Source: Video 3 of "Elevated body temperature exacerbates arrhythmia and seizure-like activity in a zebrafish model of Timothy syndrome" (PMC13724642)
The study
The authors made zebrafish carrying a knock-in cacna1c mutation (G419R, allele y680), equivalent to the human Timothy syndrome type 2 mutation G406R in the L-type calcium channel CaV1.2. They examine the heart, brain and behaviour of these fish.

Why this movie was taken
It is one of a pair of high-speed heart recordings; Video 2 is a wild-type larva and this one is a homozygous mutant. Larvae were immobilised with tricaine and filmed under a microscope at 100 frames per second; the movie is slowed to half speed. Single greyscale panel, no fluorescent marker. The blue box outlines the atrium and the orange box the ventricle, as labelled; in the study, chamber contractions were measured from changes in mean pixel intensity over time in regions covering the chamber walls. The larva's exact age and temperature are not stated for this movie (the text cites it with data from 3 to 5 days post fertilisation, apparently at the standard 28 °C). No clock or scale bar is visible. Many file frames are repeats (about 500 distinct of 3000).

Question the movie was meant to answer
How do the atrium and the ventricle contract in this larva, each on its own and relative to the other?

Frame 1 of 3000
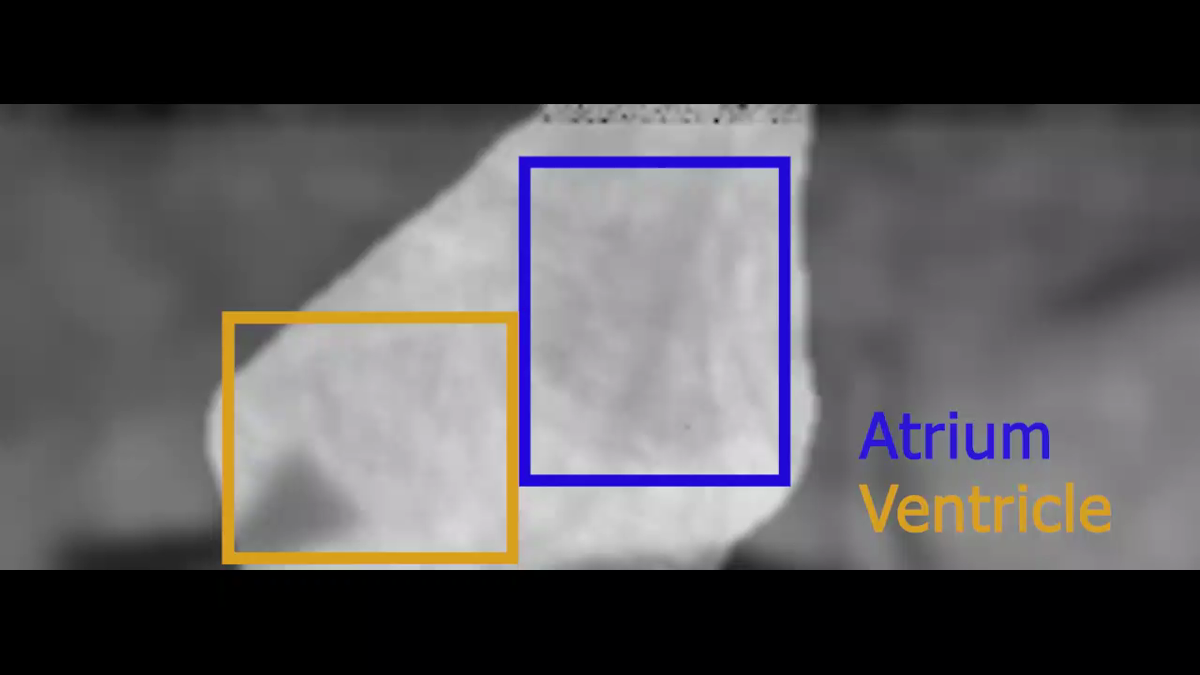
The larval zebrafish heart is a two-chambered pump: the atrium receives venous blood and passes it through the atrioventricular canal to the ventricle, which ejects it toward the gills and body. In a normal larva, pacemaker cells at the venous inflow start each beat, the impulse crosses the atrium, slows at the canal so the ventricle can fill, then triggers the ventricle, giving one ventricular beat per atrial beat. In the cardiomyocytes, CaV1.2 carries the calcium current that sustains the action potential plateau and helps drive contraction.

This larva is homozygous for G419R. In other systems, the equivalent human mutation slows channel inactivation, prolonging calcium entry and the action potential. A ventricle that stays refractory too long could miss every other atrial impulse, as in the 2:1 block seen in some patients. The recording tests whether each chamber keeps a regular rhythm and whether the two remain matched.

Here both chambers lie side by side in the pale, translucent heart region, with contrast coming from tissue and blood rather than a marker. A dark wedge lies within the ventricular region, possibly wall or adjacent tissue. The chamber walls are faint, so one frame cannot assign systole or diastole to either chamber.

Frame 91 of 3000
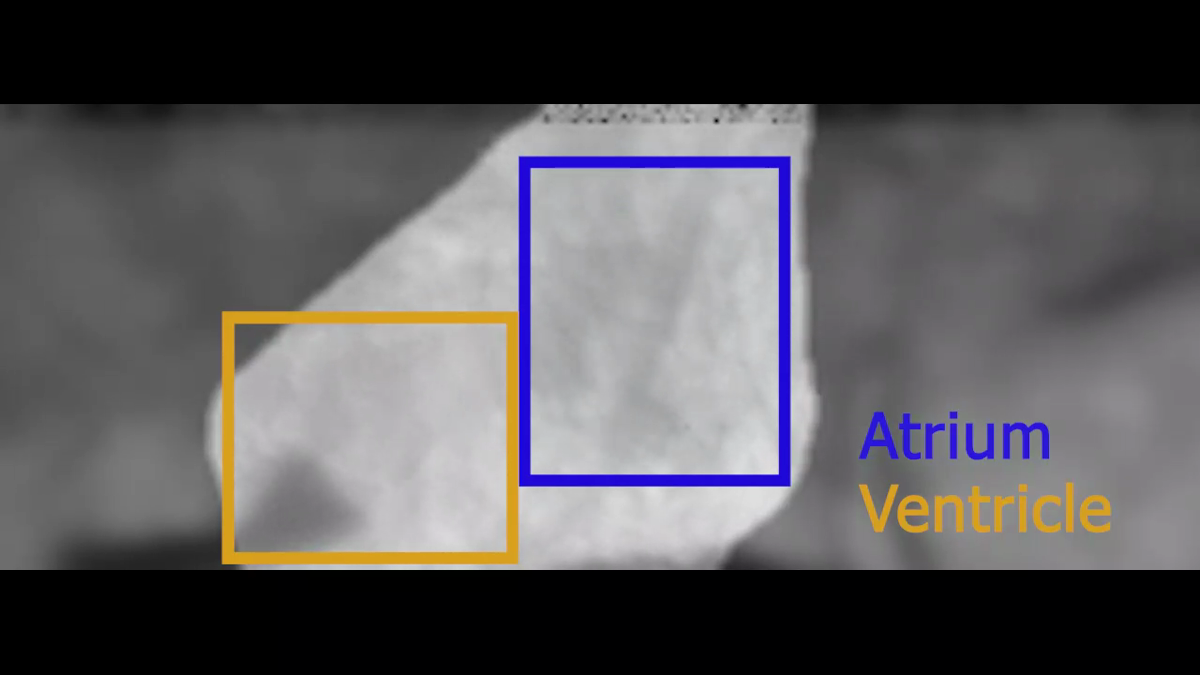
The atrium contracts twice in this interval and the ventricle answers only the first contraction. The full atrium pales sharply within about ten frames as the ventricle darkens. Blood absorbs light, so this fits an atrium passing its blood on to the ventricle. The ventricle then pales again, probably ejecting, while the atrium partly refills. About 35 frames after the first stroke the atrium pales a second time, roughly half as strongly, and this time the ventricle stays pale. The atrium then fills slowly beside it, and by the end its next stroke is just beginning.

An atrial impulse without a ventricular response is what 2:1 block would look like, but one cycle cannot show that it is stable. An extra atrial beat, or a pull on the atrium from the ventricle, would also fit. Wall thickening and movement alter brightness too, so the chamber phases remain inferred.

If the file plays at 60 frames per second, half speed makes this about 0.75 s of real time. The dark wedge hardly moves, so it is probably overlying or adjacent tissue rather than contracting ventricular wall.

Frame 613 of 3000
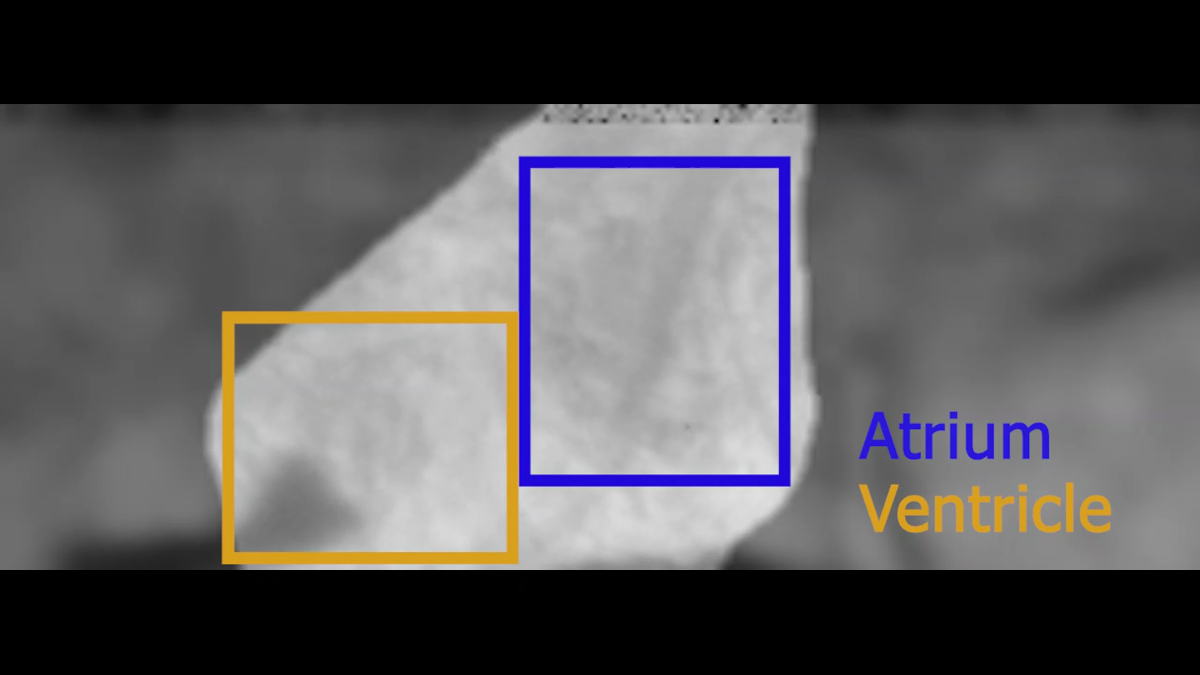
The heart has settled into a repeating pattern: in each of the six cycles of this interval the atrium contracts twice and the ventricle fills once. In the latest cycle the full, dark atrium abruptly pales and its dark interior narrows as the ventricle darkens, as expected if atrial systole fills it. The ventricle then pales, probably ejecting, and is nearly pale again when the atrium, only partly refilled, pales a second time. The ventricle does not darken in answer, and the atrium then fills slowly and stays dark.

The second paling comes about 35 frames after the first every time, so it is not random flicker or an occasional stray beat. A second atrial impulse that the ventricle does not answer, as in 2:1 block, is now the simplest reading, and a ventricle still refractory from prolonged calcium entry would explain it.

The wait after the second paling is longer, about 53 frames. An early atrial beat locked to the first and blocked would also do this, and brightness alone does not report which chamber is electrically refractory.

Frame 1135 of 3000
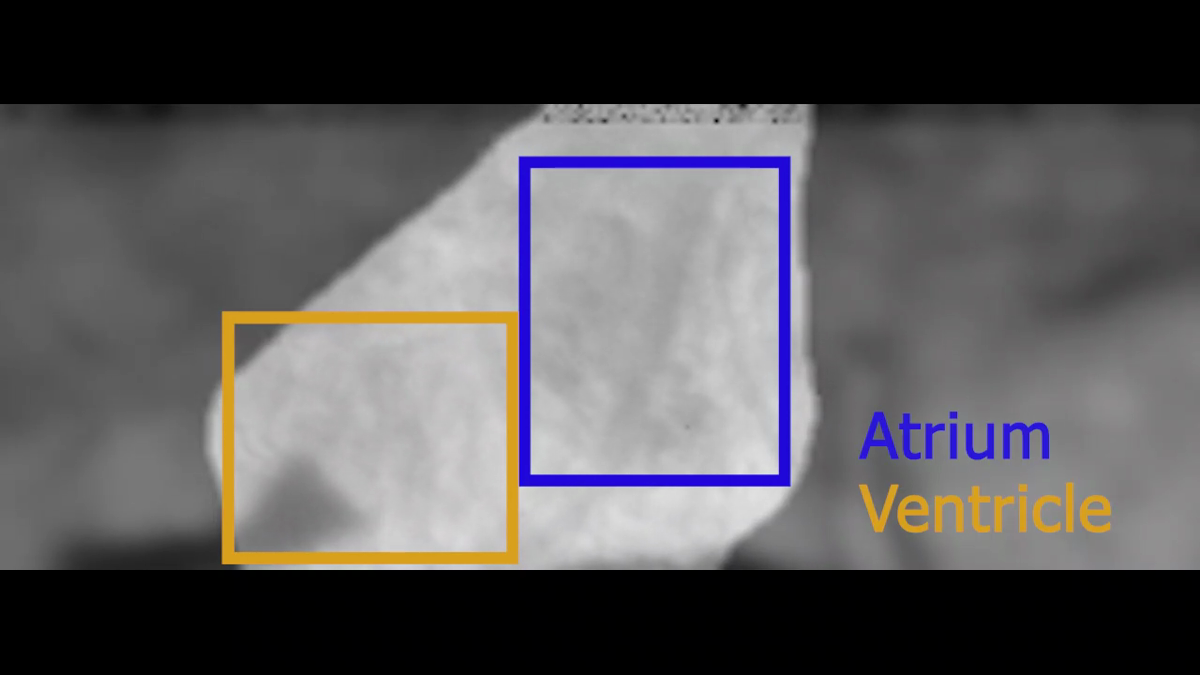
Both chambers keep cycling without a failed beat: across this interval the atrium makes six pairs of contractions and the ventricle six fillings. In the latest cycle the full atrium pales and its dark interior narrows as the ventricle darkens, fitting atrial systole and ventricular filling. As the atrium partly refills, the ventricle pales, probably ejecting, and it is almost fully pale before the atrium pales a second time. It then stays pale while the atrium takes on blood and fills.

The order matters. The second atrial paling arrives when the ventricle has largely finished lightening, so a pull from the shortening ventricle is a poor explanation. Two atrial contractions per ventricular beat fit better.

The pairs are uneven: about 35 frames from the first contraction to the second, then a longer filled phase of about 53. Simple 2:1 block with a metronomic atrium should space them evenly. Either the atrial pacemaker slows when no ventricular beat intervenes, or the second contraction is an early atrial beat that is blocked.

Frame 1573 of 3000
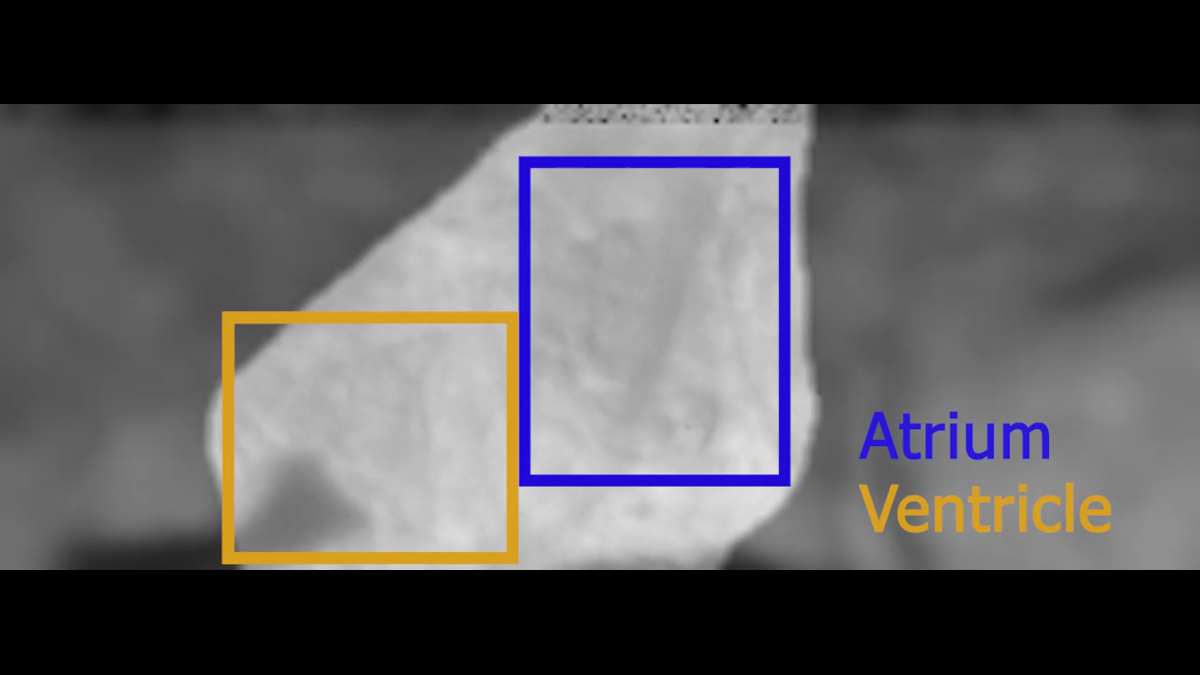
The atrium still contracts twice for each ventricular filling, through all five cycles of this interval. In the latest one it starts broadly dark with blood, pales sharply and narrows as the ventricle darkens, then refills more gradually while the ventricle lightens, probably ejecting. With the ventricle already pale, the atrium pales a second time, emptying nearly as far as before but from a partly filled state. By the end it is full again beside a pale ventricle.

The second contraction leaves a dark central core, as the first one does more faintly, and both flanks of the chamber pale around it, including the wall farthest from the ventricle. A ventricle pulling only on the canal and neighbouring wall should not do that, so the second paling is most simply a second atrial systole.

The ventricle makes no visible second response. That supports 2:1 conduction, for which prolonged calcium entry through mutant CaV1.2 and a long refractory period are the likeliest cause, although the movie does not report voltage.

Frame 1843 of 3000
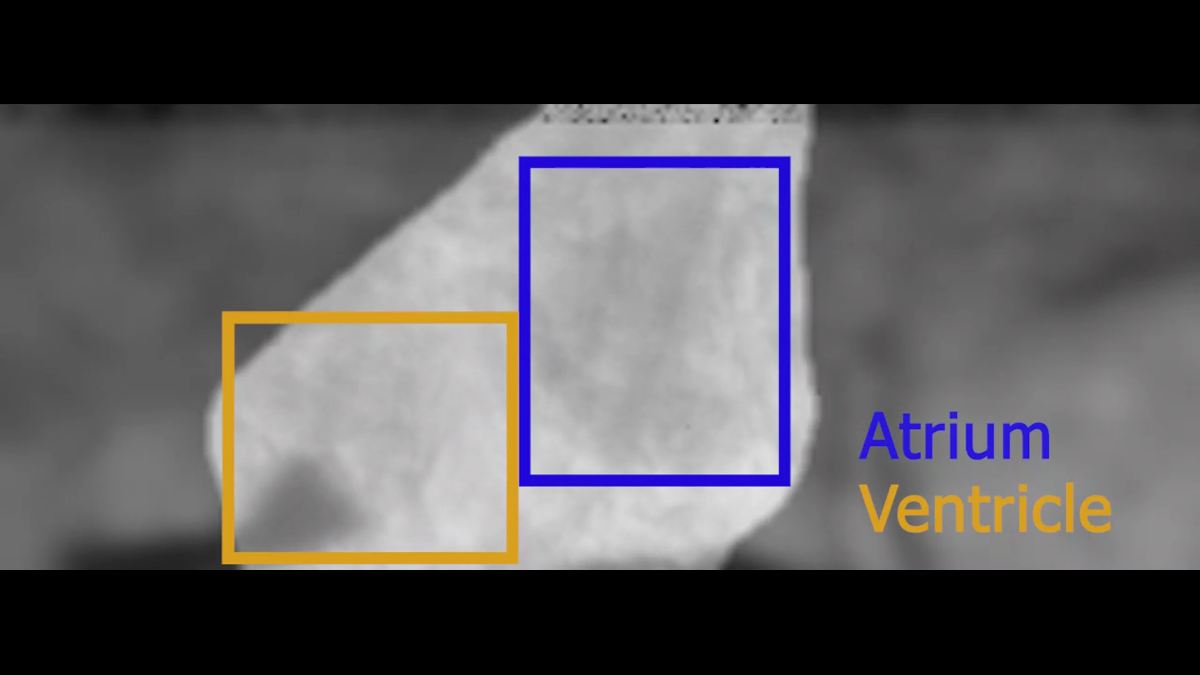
The atrium contracts twice in each of the three cycles here while the ventricle completes only one. In the latest, the full atrium empties sharply, paling to a narrow dark band as the ventricle darkens. It partly refills while the ventricle lightens, then pales again on both flanks before quickly filling. The ventricle is already nearly pale when this second contraction arrives, does not darken anew, and stays pale beside the full atrium.

The second paling brings the chamber most of the way to its emptied state, which fits atrial systole better than a local pull from the ventricle. Its smaller change in brightness reflects a start from a half-filled chamber.

Prolonged calcium entry through mutant CaV1.2 could keep the ventricle refractory when the second impulse arrives, making 2:1 conduction the leading explanation. The second contraction again follows the first by about 35 frames and precedes the next by more than 50, so an early, blocked atrial beat remains possible.

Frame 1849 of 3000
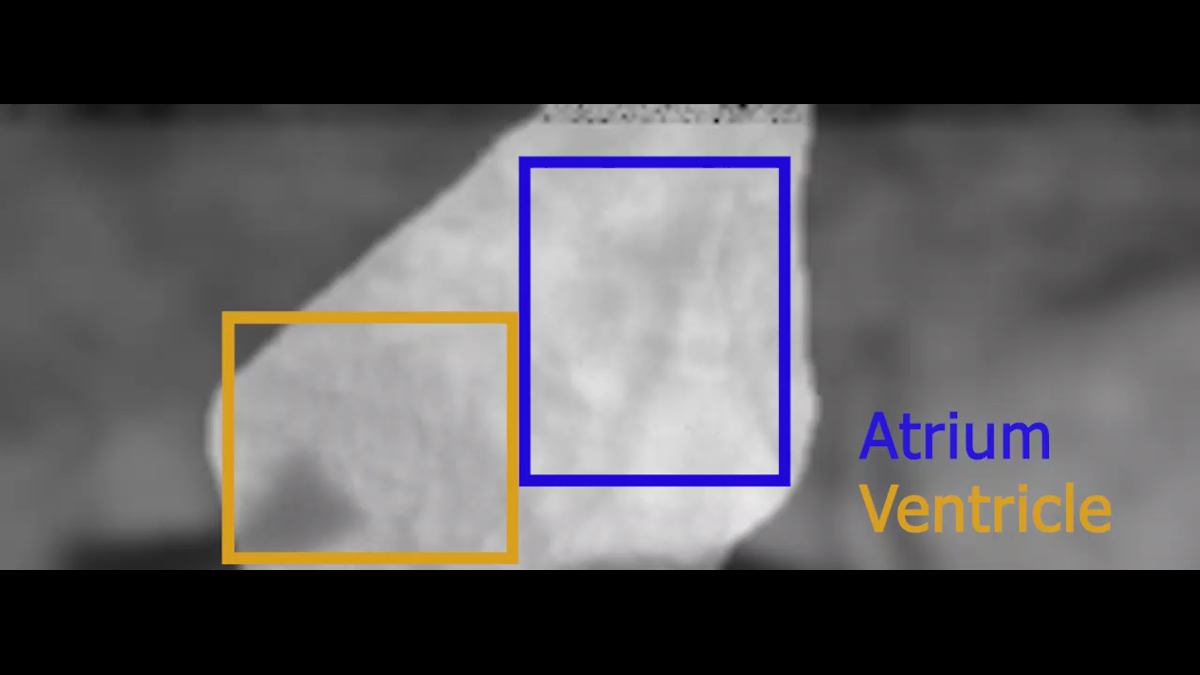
The atrium contracts and starts a new cycle, and the ventricle appears to fill as it does so. The atrium begins full and dark with blood. Its dark interior first withdraws along the wall farthest from the ventricle, then clears broadly and breaks into a narrow, fainter central band as most of the remaining blood leaves.

The ventricle darkens in step, most strongly on its atrial side, with no visible delay. That favours blood arriving over wall thickening, because the conduction delay at the canal should normally make ventricular contraction lag the atrium. Sampling is too coarse to exclude a short lag.

The uneven retreat could reflect a contraction wave crossing the atrium toward the ventricle, as expected of an impulse starting at the venous pole, where zebrafish pacemaker cells sit [PMC3473062], but the inflow is not identifiable here. This looks like the strong first emptying seen in earlier cycles, so G419R has not abolished atrial contraction. A single emptying cannot test 2:1 block, which depends on how the ventricle responds to the next one.

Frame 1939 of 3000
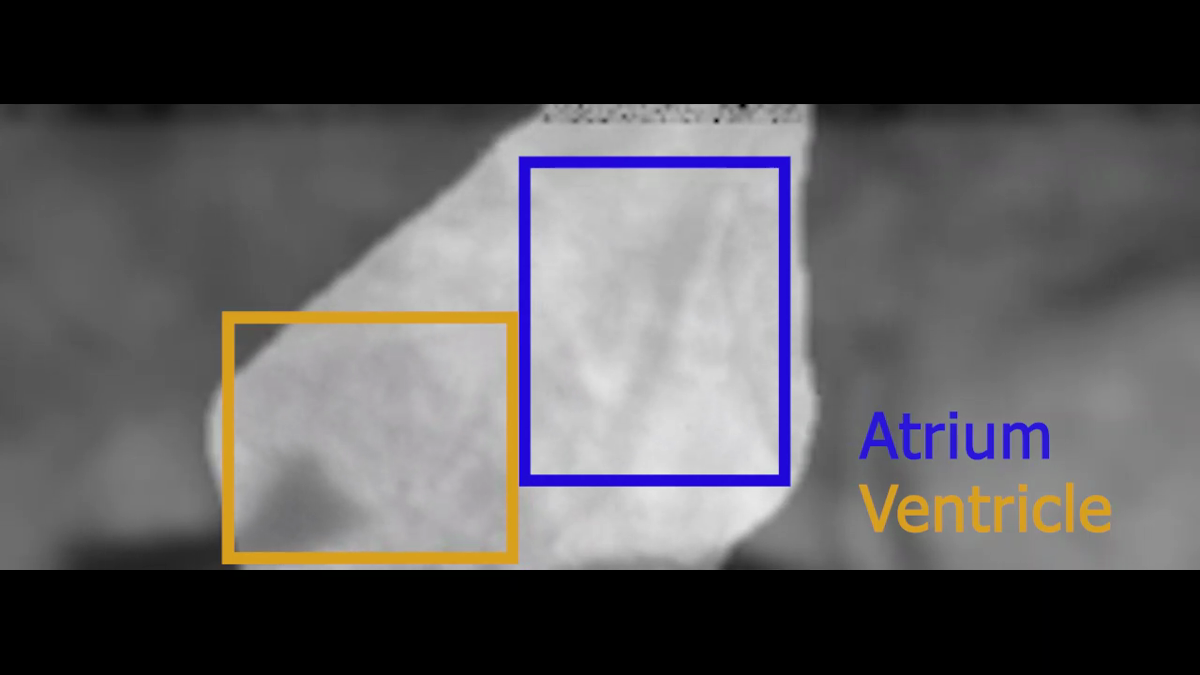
The heart completes one full cycle, from one strong atrial emptying to the next, and the atrium squeezes once more in between. After the strong stroke, blood widens the narrow dark atrial core while the ventricle lightens, probably ejecting. With the ventricle already pale, the atrium then pales clearly a second time, about 35 frames after the first stroke and nearly as far toward empty, and refills. The ventricle does not darken again until the next strong stroke, as expected if only that stroke fills it.

The second squeeze lies about two fifths of the way through the cycle rather than at its middle, where an evenly paced, unconducted beat would sit under 2:1 block. It comes after the ventricle has finished most of its lightening, so ventricular pull explains it poorly.

This cycle therefore supports two atrial contractions per ventricular beat. It does not decide between a conducted and a blocked impulse from an unevenly firing pacemaker, and a blocked early atrial beat.

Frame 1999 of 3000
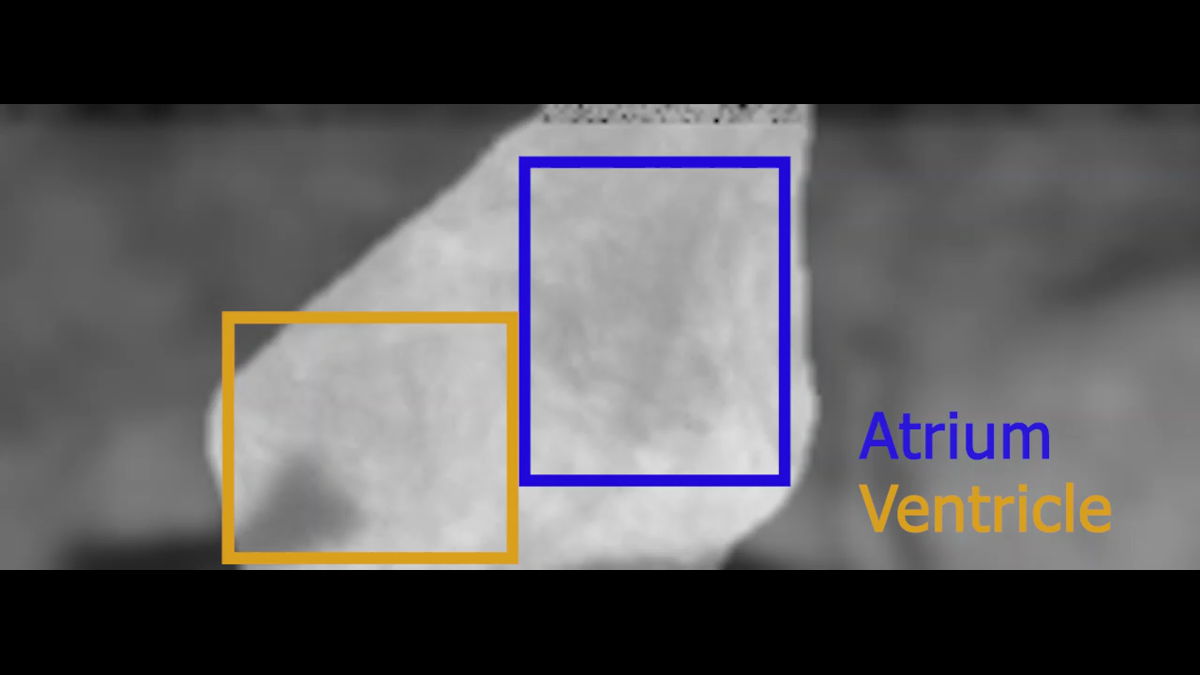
The atrium refills after its strong contraction, squeezes again and refills, while the ventricle goes through a single slow ejection. Blood first widens the narrow atrial core. The ventricle lightens over the same period, its outer part first and its atrial side last, and is nearly pale about 30 frames after the stroke. Only then does the atrium pale again, almost to its emptied state, before the dark interior spreads outward and fills most of the chamber.

The ventricle does not darken in answer. Because its lightening is almost over by then, the second atrial paling is unlikely to be a pull from the shortening ventricle, and looks like a second atrial squeeze against incoming blood.

The sequence fits an atrial impulse reaching a ventricle kept refractory by prolonged calcium entry through mutant CaV1.2, giving 2:1 conduction. That cause remains a guess, because electrical refractoriness cannot be seen here and a block in the canal would look the same.

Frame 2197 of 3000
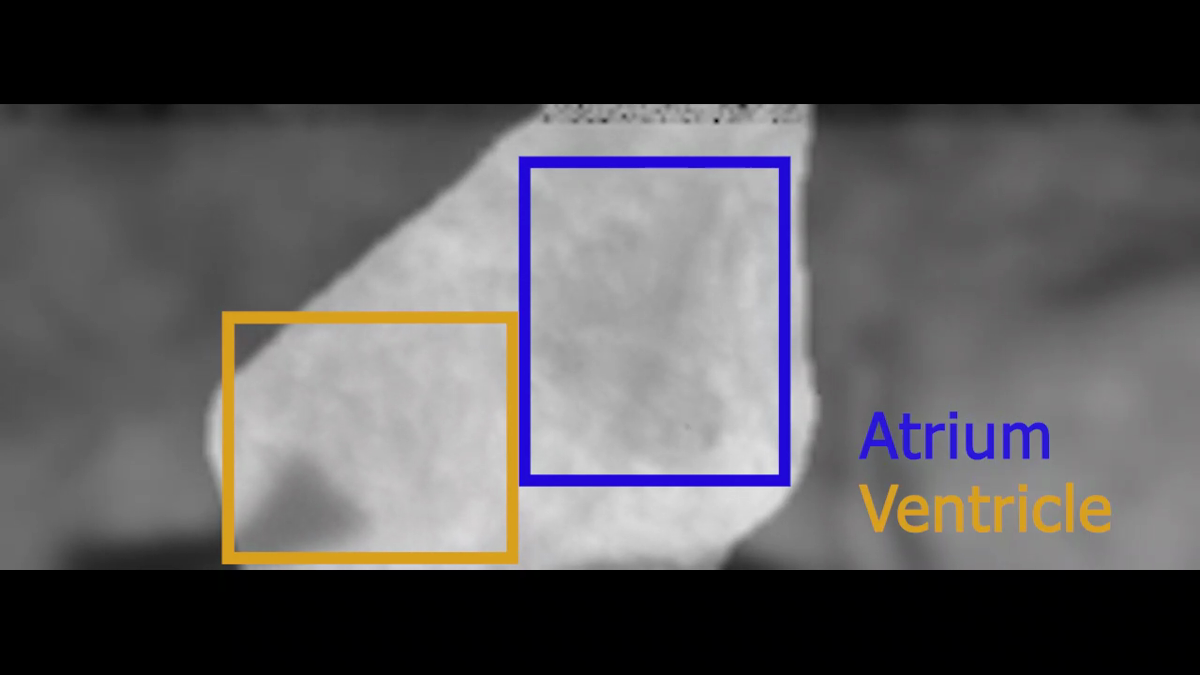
The atrium contracts twice in each of the two cycles here while the ventricle fills and empties only once. The full atrium first empties to a thin band as the ventricle darkens with blood. It partly refills while the ventricle lightens, then empties again: both flanks pale, leaving a narrow core and a patch of residual blood. Pallor on the wall farthest from the ventricle is hard to explain by ventricular pull alone. The ventricle, by now nearly pale, does not darken again and stays pale while the atrium slowly refills.

The second squeeze begins with less blood and meets a ventricle that has just finished most of its ejection and may still be contracted, so little moves forward and some may be pushed back into the veins. This strengthens 2:1 conduction, probably from prolonged ventricular refractoriness. The longer wait after the second squeeze, more than 50 frames against about 35 before it, still allows an early, blocked atrial beat.

